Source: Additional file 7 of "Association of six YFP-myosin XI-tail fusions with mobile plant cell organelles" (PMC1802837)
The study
The authors replace the motor domain and IQ-containing neck of six Arabidopsis myosin XI proteins with yellow fluorescent protein (YFP), express these tail fusions transiently in plant cells, and examine where the fusions go. They also shorten the tails stepwise to find which parts matter.

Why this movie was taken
It belongs to the tail-shortening series. Nicotiana benthamiana (tobacco) leaves were infiltrated with Agrobacterium carrying YFP::myosin XI-6-nocoil, in which the myosin XI-6 (MYA2) tail starts just after the coiled-coil region and keeps its C-terminus. Leaf cells were imaged live by confocal microscopy 48 h later. Yellow is the YFP fusion; red is chlorophyll autofluorescence, marking chloroplasts. Single panel. The printed clock runs from 0 to 79.87 s; about 50 distinct images would mean roughly 1.6 s between images. Playback is 8 times real speed. No scale bar is shown; an untreated comparison is not included.

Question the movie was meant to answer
How is the YFP signal of this shortened tail distributed in leaf cells, and what, if anything, does it do over time?

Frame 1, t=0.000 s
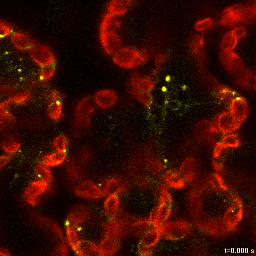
These are tobacco leaf cells, probably mesophyll given how many chloroplasts line them. In such cells a large vacuole presses the cytoplasm into a thin layer against the wall, with strands crossing the interior. Organelles normally travel through this cytoplasm along actin filaments, pulled by class XI myosins: the motor domain walks, the neck acts as its lever, the coiled coil pairs two heavy chains, and the globular tail at the C-terminus binds cargo. YFP::myosin XI-6-nocoil has lost the motor, neck and coiled coil, so it cannot walk. The movie asks whether the remaining tail still finds a target, and whether that target moves; any directed movement would have to come from the cell's own motors or from streaming.

At the start, the fusion is concentrated in discrete bright bodies, several of them against chloroplasts in the peripheral cytoplasm. Others lie among faint, thread-like and ring-like YFP signal between chloroplast rows, probably cytoplasm in strands or a thin cortical sheet holding a dispersed pool. So the tail can gather in puncta without its coiled coil. Whether these are organelles or protein aggregates cannot be told without an organelle marker, and one frame cannot show whether they move. YFP brightness differs between cells, as expected for transient expression.

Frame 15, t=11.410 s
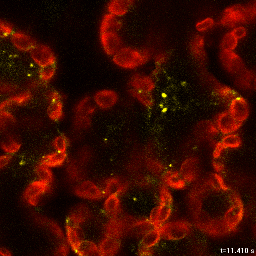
The YFP-tagged bodies are mobile, and neighbours in one cell move independently. Of the two brightest, one shifts about half a chloroplast length toward the nearby chloroplasts over the first 5 s, then dims, probably leaving the focal plane; its partner only creeps. From about 6.5 s a bright body sharpens below that partner and heads for it in lengthening steps, the last about 0.35-0.4 chloroplast lengths in 1.6 s. By 11.4 s it has covered roughly three-quarters of a chloroplast length and stands just short of the partner, so the cell has a new bright pair. Puncta in the upper-left cell rearrange too, and one enters view in a chloroplast-lined cell below.

The chloroplasts hardly move, so sample drift cannot explain this, and a uniform stream would not carry one body while leaving its neighbour. A run this straight and this long fits a body engaging actin through the cell's intact myosins, whose movement the tail has not fully blocked, though local streaming could contribute; diffusion explains only the small shifts. Mobility makes organelle binding plausible, but small aggregates could also be carried. The faint thread-like YFP pool persists.

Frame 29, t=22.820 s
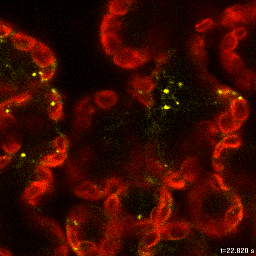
The fusion-bearing bodies gather and part without visibly merging for good. In the upper-left cell, one body travels roughly 0.4 chloroplast lengths in 3.3 s toward a neighbour that barely moves, and by about 16 s they form a tight cluster beside a small chloroplast. By 18 s it resolves into at least three spots, so another body has joined or was unresolved. At 22.8 s one bright body stands apart from others at the chloroplast edge. Lasting separation argues against sticky aggregates simply coalescing, though it does not prove these are organelles.

Nearby, a body against the next chloroplast stays put for the whole interval, while another appears above it and settles at that chloroplast's upper end. The bright central pair only creeps as a smaller body appears beside it. This mix of pausing and short runs suggests individual, intermittent engagement with actin, probably through native myosins; local streaming or Brownian motion could explain the shorter shifts.

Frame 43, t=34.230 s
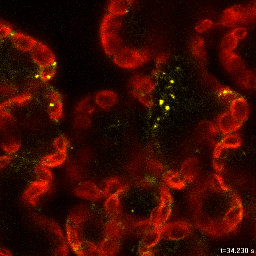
The fusion-bearing bodies continue their stop-and-go behaviour, with one clear start. In the central cell, the upper of the two bright bodies barely moves until about 31 s. It then moves off toward its partner and covers roughly 0.3 chloroplast lengths in the last 1.6 s, ending beside it but still separate. The partner hardly shifts, so a flow carrying both is unlikely. A pause followed by a faster run fits intermittent pulling along actin, probably by native myosins, though a local cytoplasmic current remains possible.

Below the pair, faint YFP signal sharpens into a bright body by 26 s, which shifts, dims and gives way to two smaller spots by 31 s; whether it parted or left the focal plane cannot be told. The isolated body in the left-hand cell shifts and dims by 26 s, then is lost.

Bodies also gather at the small chloroplast of the upper-left cell. One appears at its outer end by 24.5 s and stays, a second creeps about 0.3 chloroplast lengths along it without pausing long, and a third approaches from the open cytoplasm. On the chloroplast just below, one body remains almost fixed, perhaps tethered or simply wedged there. The tail therefore marks both mobile and stationary bodies, whose identity is still open.

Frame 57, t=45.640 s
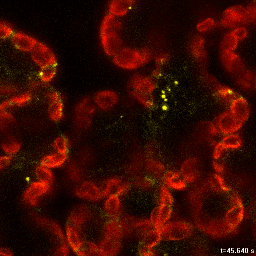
The bodies carrying the tail fusion go on switching partners in the central cell. The upper bright body, which had just run toward its partner, backs away by about 0.2 chloroplast lengths between 37.5 and 39.1 s, while the partner only creeps. A third body appears at the nearby chloroplast edge at 39.1 s and approaches the retreating one. They form an unresolved cluster by 44.0 s, and by 45.6 s three distinct spots lie in a row, so one of the two was itself a tight group or another body joined. The bodies thus crowd together yet remain separable, again arguing against irreversible clumping. A row suggests a shared actin track, but no actin is labelled. Reversal fits switching between tracks, though local currents or Brownian motion could produce steps this small.

At the small chloroplast of the upper-left cell, the approaching body reaches the inner edge by 35.9 s and stays, while the one creeping along the chloroplast carries on slowly, fading as it nears the outer side. On the chloroplast below, the body that had stayed almost fixed holds until 40.8 s, shifts by about 0.2 chloroplast lengths at 42.4 s, appears as two dimmer spots at 44.0 s and is gone by 45.6 s. It was therefore not permanently held, and may have been two bodies lying together. A bright body also enters view in the left-hand cell at 45.6 s. Meanwhile the chloroplasts stay almost still.

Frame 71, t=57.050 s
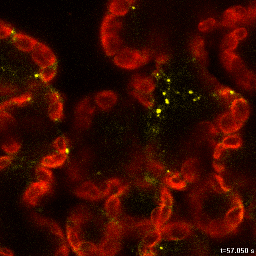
The central cell brings further tail-labelled bodies into view away from the chloroplast-edge group, and they too move independently. One is faintly visible at 47.3 s and two by 48.9 s. If identities are followed correctly, the lower one travels about three-quarters of a chloroplast length by 53.8 s, passing the level of its neighbour, which barely shifts; it then turns sideways and returns toward that neighbour by about a third of a chloroplast length. By 57.1 s three spots are resolved. Successive steps in one direction fit transport along actin by native myosins better than Brownian jitter, and the turn could be a change of track, but a local current remains possible.

At the chloroplast edge, two small spots close into one bright body beside the largest at 47.3 s. The largest then creeps away, about 0.3 chloroplast lengths overall, and the gap roughly doubles. Crowding is again reversible.

In the left-hand cell, one body jitters back and forth by 0.1-0.3 chloroplast lengths per image without getting far, then steps about 0.4 toward the chloroplasts at 53.8 s and is gone by 55.4 s; such motion without a direction looks more like loose or confined movement than a run. Another brightens at a chloroplast edge. Both are visible at 52.2 and 53.8 s, so this is not one body relocating. The tail alone thus still labels bodies that pause, jitter and run.

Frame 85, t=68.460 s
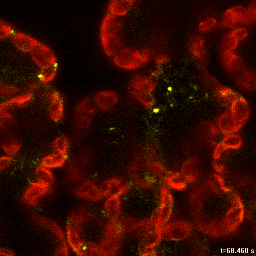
The tail-labelled bodies now make some of their clearest directed runs. At the lower end of the central cell, a small body leaves a chloroplast edge, crawling until about 60 s, then covering roughly 0.25-0.3 chloroplast lengths per 1.6 s in one direction. It follows faint thread-like YFP, probably a cytoplasmic strand, before fading after 63.6 s; a fainter spot lies ahead of it on the same strand and also shifts onward. This fits engagement with actin through native myosins better than Brownian motion, though streaming along the strand could carry both.

Above, two bodies converge into a tight cluster at 61.9 s. A bright body then runs out of the cluster, leaving a small spot behind, and slows to a halt by about 68 s, roughly 0.6 chloroplast lengths away. The upper body ahead of it does not wait: from 63.6 s it moves off toward the upper end of the adjacent chloroplasts, is dimmer at 66.8 s and is gone by 68.5 s. The two therefore do not fuse. The largest body stays near the chloroplast.

At the small chloroplast of the upper-left cell, a body brightens again at the outer end by 61.9 s and remains, at the spot where one sat from about 24 to 49 s, while another stays at the opposite edge. A place that is left and refilled hints at a preferred site beside the chloroplast, though one body dipping out of focus would look the same.

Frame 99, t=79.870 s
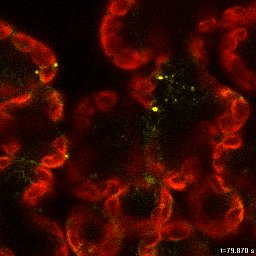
The tail-labelled bodies keep up their stop-and-go movement to the end. In the central cell, the upper bright body hovers until about 76.6 s, then travels about 0.6 chloroplast lengths in the last 3.3 s toward the upper end of the adjacent chloroplast group, close to the route two earlier bodies took at 0-6.5 s and 63.6-66.8 s. It ends there beside smaller spots. The larger body by the chloroplast only shifts out and back by about 0.2 chloroplast lengths, so one shared current again explains little. A pause followed by a run along a repeated route fits renewed engagement with a standing actin track through native myosins, though local streaming remains possible.

In the upper-left cell, the body at the inner edge of the small chloroplast shifts outward by about 0.2 chloroplast lengths in the last image, while its partner at the other end stays; one image is too little to show that it has detached.

Over 80 s, the tail without its coiled coil labels discrete, separately moving bodies plus a faint thread-like pool. A diffuse YFP patch beside the lower chloroplasts has slowly grown about twice as bright without moving, perhaps as the tissue drifted in focus. In other work, larger MYA1 and MYA2 tail pieces went to peroxisomes, unidentified vesicles or the cytoplasm [PMC3807578], whereas a MYA2 globular tail gave only a few dots [PMC8153422]. Organelle binding is plausible, but only a co-expressed marker could identify these bodies.

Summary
In these leaf cells, native class XI myosins normally carry organelles along actin through a thin cytoplasmic layer around the vacuole. The YFP-tagged MYA2 tail has no motor, neck or coiled coil, so it can only bind something and ride along. From 0 s it labels discrete bodies, many beside chloroplasts, over a faint thread-like and patchy pool. The bodies move independently while chloroplasts stay almost still. In the central cell, one body runs about three-quarters of a chloroplast length by 11.4 s to form a new bright pair. The other member of that pair pauses and then runs toward it (about 31-34 s), backs away at 37.5-39.1 s, and three spots stand in a row by 45.6 s. Further bodies have come into view by 57 s. A small body runs along a faint thread at about 60-63.6 s, and another travels about 0.6 chloroplast lengths after 76.6 s. In the upper-left cell, bodies collect at one small chloroplast from about 24 s. Clusters form and separate repeatedly. This stop-and-go behaviour probably reflects intermittent pulling by native myosins, though local streaming could contribute.

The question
The shortened tail lies mainly in discrete bodies of differing brightness, free in the cytoplasm or against chloroplasts, with a weaker dispersed pool. The bodies pause, run, reverse, cluster and separate over seconds; the overall pattern does not change, apart from one diffuse patch that slowly brightens. The movie answers distribution and behaviour clearly for this focal plane: compare 0, 22.8, 45.6, 57.1 and 79.9 s for distribution, and the frames around 6.5-11.4 s, 31-39 s and 76-80 s for movement. The longer MYA2 tail, filmed in similar chloroplast-lined cells (Additional file 3), also marks a few bright bodies that shift in short steps. The present movie answers only partly what this means. Without an organelle marker the bodies cannot be identified; in other work, dots of a related globular tail (XI-K) became more numerous with stronger expression [PMC8153422], so aggregates remain possible. Without an untreated comparison we cannot say whether the tail slows traffic. The movie shows that the coiled coil is not required for punctate labelling, but not that binding is normal.

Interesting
1. Bodies stop at chloroplasts and use the same places again. At the small chloroplast of the upper-left cell, the outer end holds a body from about 24 to 49 s and again from 61.9 s, the inner edge holds one from 35.9 s almost to the end, and a third creeps more than half a normal chloroplast length along it in about 20 s. If they are peroxisomes, which sit closer to chloroplasts in the light [PMC9632854], this could be tethering that serves photorespiration; crowding in thin cytoplasm or focus changes could also explain it. Confidence is low to moderate. Co-express a peroxisome marker and compare dwell times at chloroplasts with those elsewhere, including in tether mutants.

2. Some routes are shared. Three bodies in the central cell leave, one after another, toward the upper end of the same chloroplast group (0-6.5, 63.6-66.8 and 76.6-79.9 s), and two follow the same lower strand at about 54-64 s. They could share an actin bundle, or a local current. Confidence is moderate that routes recur, low on the cause. Image them with an actin reporter, then add latrunculin B. Actin-based runs should stop, but so should streaming, so inert tracer beads or unlabelled particles are needed to separate the two.

3. A diffuse YFP patch beside the lower chloroplast group stays in place while bright bodies travel, yet its brightness rises steadily to about twice the starting value over 80 s, as mean YFP signal in the field falls by about 14%. A slow focus drift is the simplest reading, because chlorophyll signal next to it also rises by about a fifth; slow accumulation of tail is the alternative. It could be a cytoplasmic pocket, ER or out-of-focus nucleus. Confidence is high that it brightens, low on cause and identity. Use ER and nuclear markers, z-stacks over time, and photobleaching to measure exchange.

